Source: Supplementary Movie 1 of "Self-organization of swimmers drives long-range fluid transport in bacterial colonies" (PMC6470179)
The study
The authors grow colonies of flagellated bacteria on agar, in which most cells have become non-motile (sessile) but some still swim. They film the motile cells, measure their movement, and ask what physical interactions govern it and what it might do for the colony.

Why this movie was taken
It is part of the basic description of an undisturbed colony. Wild-type Proteus mirabilis BB2000 was grown on soft (0.6%) LB agar at 30 °C and about 85% relative humidity for about 24 h, before swarming began. Motile cells are about 2 to 10 µm long. Single panel, phase contrast, 40x objective, no fluorescent label or treatment. The field is at the colony edge; the dark strip along the top is probably bare agar outside the colony (the paper says this only for a similar image). Recorded at 30 frames per s and played at 10; the printed clock gives real time, 0.03 to 3.33 s over 100 frames. Scale bar 20 µm.

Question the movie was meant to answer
How are cells at and near the colony edge arranged, and how do they move?

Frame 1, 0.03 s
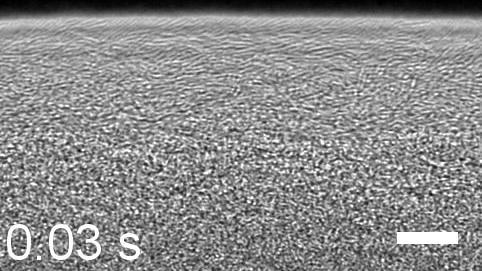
A Proteus mirabilis colony advances across agar partly because its cells grow and divide, pushing neighbours outward, while water and nutrients come up from the gel. Each motile rod swims by turning flagella spread over its body, with rotary motors powered by the ion gradient across its membrane, and it needs a liquid film to do so. Most cells here are sessile, so a swimmer must move among or over packed neighbours, where collisions, shared fluid flow and the colony boundary could all steer it. This colony has not yet begun swarming, the later stage in which Proteus makes long, heavily flagellated cells; the movie asks how the cells are arranged and move before that.

At the start, the colony is dense right up to a smooth, gently curved margin. In roughly the outer 30 to 40 µm, cells form fine streaks that run mostly along the margin, with some patches tilted, so neighbouring rods share an orientation, as crowded rods tend to do. Farther in, that order gives way to a coarse, grainy texture with no clear common direction. The colony probably thickens there, so overlapping cells blur together in phase contrast, though tilted or disordered rods could look similar. One frame cannot show which cells are swimming.

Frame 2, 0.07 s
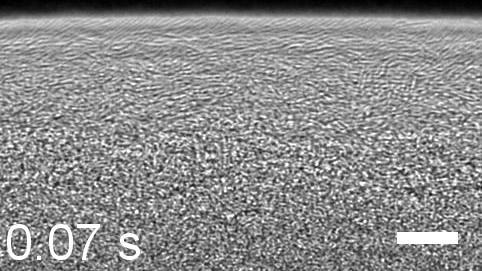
The rods at the very edge are already streaming along it, as a sheet, within this single 33 ms step. Outline and orientation hold steady, because rods sliding lengthwise along a margin leave both unchanged, but the fine streaks in the outer 6 µm are displaced together by about 1 µm, a speed near 30 µm/s. The sense is clockwise around the colony as displayed. That is a typical speed for a flagellated swimmer, and growth could never supply it. The shift shrinks with depth and is nearly gone about 14 µm behind the rim, so neighbouring rows of rods slide past one another.

Deeper in the aligned band, most of the fine streaks fail to match between the frames, which suggests rods crossing quickly in several directions. The grainy interior keeps much more of its pattern over this step, so cells there probably move more slowly or sit among more sessile neighbours. I cannot yet follow any single swimmer.

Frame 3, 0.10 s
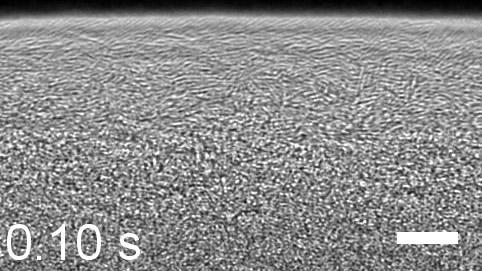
The edge rods keep streaming in the same direction over a second 33 ms step, again by about 1 µm in the outer 6 µm and progressively less down to about 14 µm. Repeating direction, speed and depth profile make a chance rearrangement or camera noise an unlikely cause. Free diffusion would move a micrometre-sized rod only about 0.1 µm, with no preferred sense, so flagella are almost certainly driving this flow. The streaks at the rim tilt slightly toward the margin at their leading ends, as expected if swimmers press against the boundary while sliding along it.

Farther back, the streaks of the aligned band are mostly replaced again, while a few steeply tilted ones about 15 to 25 µm behind the rim keep their place. Those are probably sessile rods, with motile cells passing over or around them. The grainy interior still retains much of its pattern, so its cells reshuffle more slowly than those of the band.

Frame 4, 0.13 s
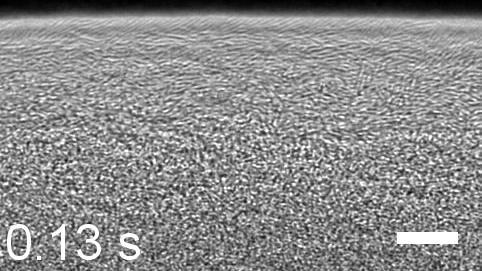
The rods form two zones of motion, a coherent stream at the rim and a mixed crowd behind it. The outer 6 µm advances again by about 1 µm, in the same clockwise sense, and the speed falls away over the next 8 µm. Packed rods that share a direction slide lengthwise without having to turn, which probably lets the stream run fast at high density.

Behind it, the aligned band loses most of its fine match in each step, yet part of the pattern stays fixed, including the steep patch. This fits motile rods swimming parallel to the margin among sessile ones. In the band and farther in, the small net bias is opposite to the rim stream. It is much weaker than the rim signal and cannot come from a drifting stage, since the rim goes the other way at the same time. It may be a return current, or simply more swimmers heading that way.

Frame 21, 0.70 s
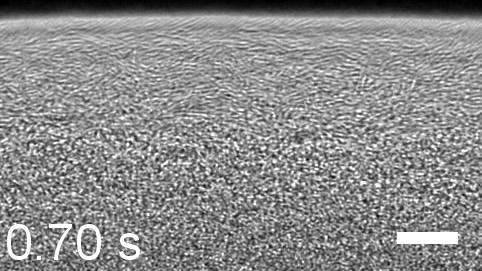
The edge stream persists through this half second at about 30 to 32 µm/s, so a rod in it could travel roughly 18 µm along the margin while the colony's outline stays still. A current this steady probably depends on the boundary, which turns arriving swimmers along itself, and on neighbours that keep them aligned. The order at the rim therefore belongs to a moving crowd whose members are continually exchanged along the edge.

The aligned band behind the stream is different. Part of its pattern is the same as half a second ago, including the steep patch, so a framework of sessile rods probably lies there while swimmers pass over or between them. A weak net bias in the opposite sense recurs in nearly every step, both in the band and in the grainy interior. The slow change of the interior grain, over tenths of a second, suggests less vigorous or more hindered movement there.

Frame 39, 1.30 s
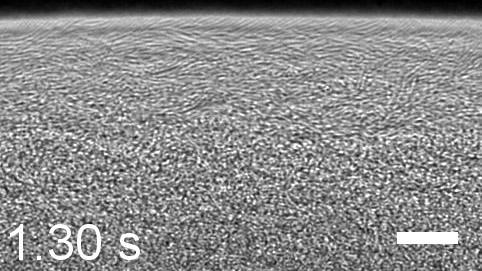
The rim stream keeps its pace, about 32 to 34 µm/s, while a disturbance grows on its inner side. From about 0.8 to 1.0 s, a fan of rods about 5 to 15 µm behind the margin swings across the band's alignment, then flattens. By 1.2 to 1.3 s, shallow arches have formed just behind the rim, and a second group of rods lies steeply across its neighbours farther back along the stream. These bends sit where the stream's speed falls away and the opposite bias begins. Shear between them, or swimmers crossing from one to the other, would probably turn groups of rods together because packed rods rotate as neighbours.

The outermost rods slide past the bends without losing direction. Deeper, the steep patch about 20 µm behind the rim stays exactly in place, which fits sessile rods better than a bend through which cells pass. The weak opposite bias in the band and interior continues.

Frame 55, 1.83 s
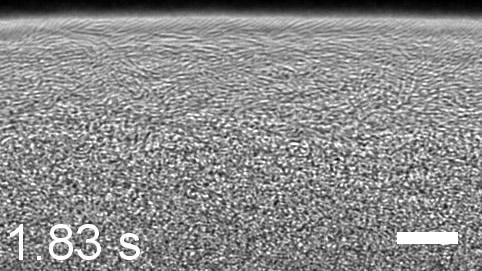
The rim stream runs on at about 31 to 34 µm/s while the alignment just inside it is redrawn. The shallow arches seen at 1.30 s flatten by about 1.5 s. The group of steeply turned rods, about 5 to 15 µm behind the margin, stays near the same place through most of this half second and is easing by 1.83 s, although curved streaks still lead away from the margin there. A bend that lingers while cells stream past its outer side is probably maintained by the shear, or by a few slow rods that deflect their neighbours. Cells entering focus could contribute, but would not explain its persistence.

The older steep patch, deeper and elsewhere along the margin, again keeps its position while fine streaks around it change, as expected of sessile rods crossed by swimmers. The opposite bias in the band and interior is present throughout, so the two directions of movement form a lasting arrangement and not a brief fluctuation.

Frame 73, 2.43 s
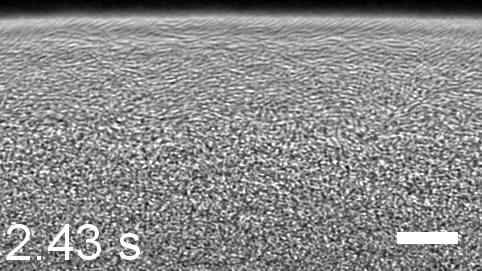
The edge stream speeds up slightly, to about 35 µm/s, as the bend on its inner side dies away. Curved streaks remain behind the rim until about 2.1 s, and by 2.43 s most rods there lie in shallow, margin-parallel lines again. Rods sliding in the stream probably help restore this order, since a tilted rod beside a fast, aligned sheet is pushed back toward its direction. Tilted rods could also have swum away or left focus. The anchor in either case would be a moving layer.

The older steep patch remains in the same position after more than two seconds, and the fine streaks that change across it run mostly parallel to the margin. The simplest reading is two populations in one place, sessile rods held at an angle and swimmers following the band's direction. Farther in, the interior grain turns over in tenths of a second and keeps its weak bias opposite to the rim.

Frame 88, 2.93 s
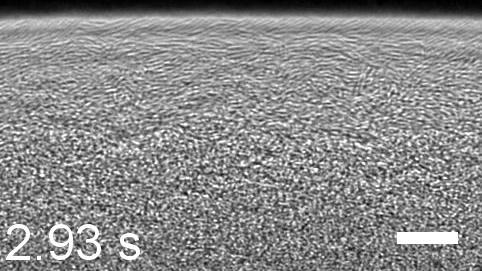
The colony keeps its two zones of motion, with the rim streaming at about 35 to 36 µm/s and the cells behind it weakly biased the other way. About 17 to 27 µm behind the margin, a few close, parallel rods lie nearly across the band's alignment and show clearly at 2.93 s. They occupy the same place as the steep streaks at the start of the movie, so they have probably been there throughout and become more or less distinct as swimmers pass over them. Rods that hold position to within about one cell width while the rim stream could have carried a cell roughly 100 µm are best read as sessile, wedged side by side or stuck to the agar. A fixed mark on the agar surface could look similar.

Such cells are obstacles as well as scaffold, since swimmers that collide with them may slow or turn. The stream at the rim, where no such fixed group is evident, stays the fastest and most coherent part of the colony.

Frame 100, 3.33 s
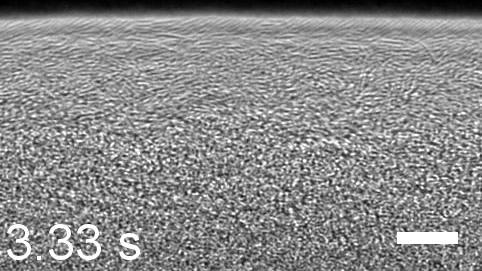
The edge rods finish as they began, streaming along the margin in one direction, now at about 36 to 37 µm/s. Since the first frame, a rod in this outer 6 µm could have travelled about 115 µm, while the outline and the slant of the rim streaks have barely changed. The steep rods about 20 µm behind the margin keep their place and orientation, fainter by the end, which fits sessile cells seen through passing swimmers.

Across the movie, the colony's motile cells form a fast stream hugging the boundary, a layer about 6 to 14 µm deep where the speed falls away, and a broader zone behind it with a weak bias the other way. The aligned band mixes swimmers running parallel to the margin with a fixed framework of rods, and the interior reshuffles more slowly. The rim stream's direction and speed are clear. The speed of the opposite movement, and how much of either flow is fluid carried along, remain unresolved.

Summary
The motile rods at the colony's edge stream along it in one direction throughout the movie, while cells behind them are weakly biased the opposite way. In the outer 6 µm the streaks travel together clockwise around the colony as displayed, at about 30 µm/s at the start and 36 µm/s by 3.33 s. The speed falls away between about 6 and 14 µm. From about 16 to 60 µm a much weaker counter-movement appears in nearly every pair of frames. The margin itself stays put, because growth takes minutes.

Rods lie mostly along the margin in the outer 38 µm or so; farther in, a grainy, probably thicker layer shows no common direction. The aligned band behind the stream changes fastest, losing most of its fine match within 33 ms, whereas the interior reshuffles over tenths of a second. Part of the band's pattern never moves, including steep streaks about 20 µm behind the margin, so sessile rods probably form a framework crossed by swimmers. Bends form where the stream slows, at about 0.8 to 1.0 s and again at 1.2 to 1.7 s, and have eased by 2.43 s.

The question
The movie answers both parts. Cells are densely packed, aligned with the edge and streaming along it, with a broader, weaker movement in the opposite sense behind. Every 33 ms step of the first four frames already shows the rim stream, and each later interval repeats it. The two directions at the same moment exclude stage drift. The rim direction, speed and width are secure. The speed of the counter-movement is not, because swimmers there soon lose their match among other cells, and I could not follow single rods. Flow of fluid cannot be separated from swimming here.

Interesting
First, the rim stream has a handedness. Flagellated cells turn consistently beside a surface; E. coli circle clockwise seen from above a solid surface and so favour one sidewall of a channel [PMC13078776]. In the same study's dilute colony, a lone swimmer that reaches the edge also turns and runs along it clockwise, so single-cell turning probably selects the direction. A mutant with reversed flagellar rotation or handedness would test this.

Second, crowd alignment seems to be needed as well. In the same study's colony of smooth-swimming B. subtilis, where edge rods stand in jammed, disordered clusters, I find no coherent rim stream. I am moderately confident, since the species also differs. Comparing tumbling and smooth-swimming cells of one strain at equal density would help.

Third, the opposed movements might carry material around the colony in two adjacent loops. The counter-movement is consistent but weak in these frames. Tracer beads, with sparsely labelled cells filmed at high speed, would show whether fluid and cells circulate together, and whether the fixed rods slow them.

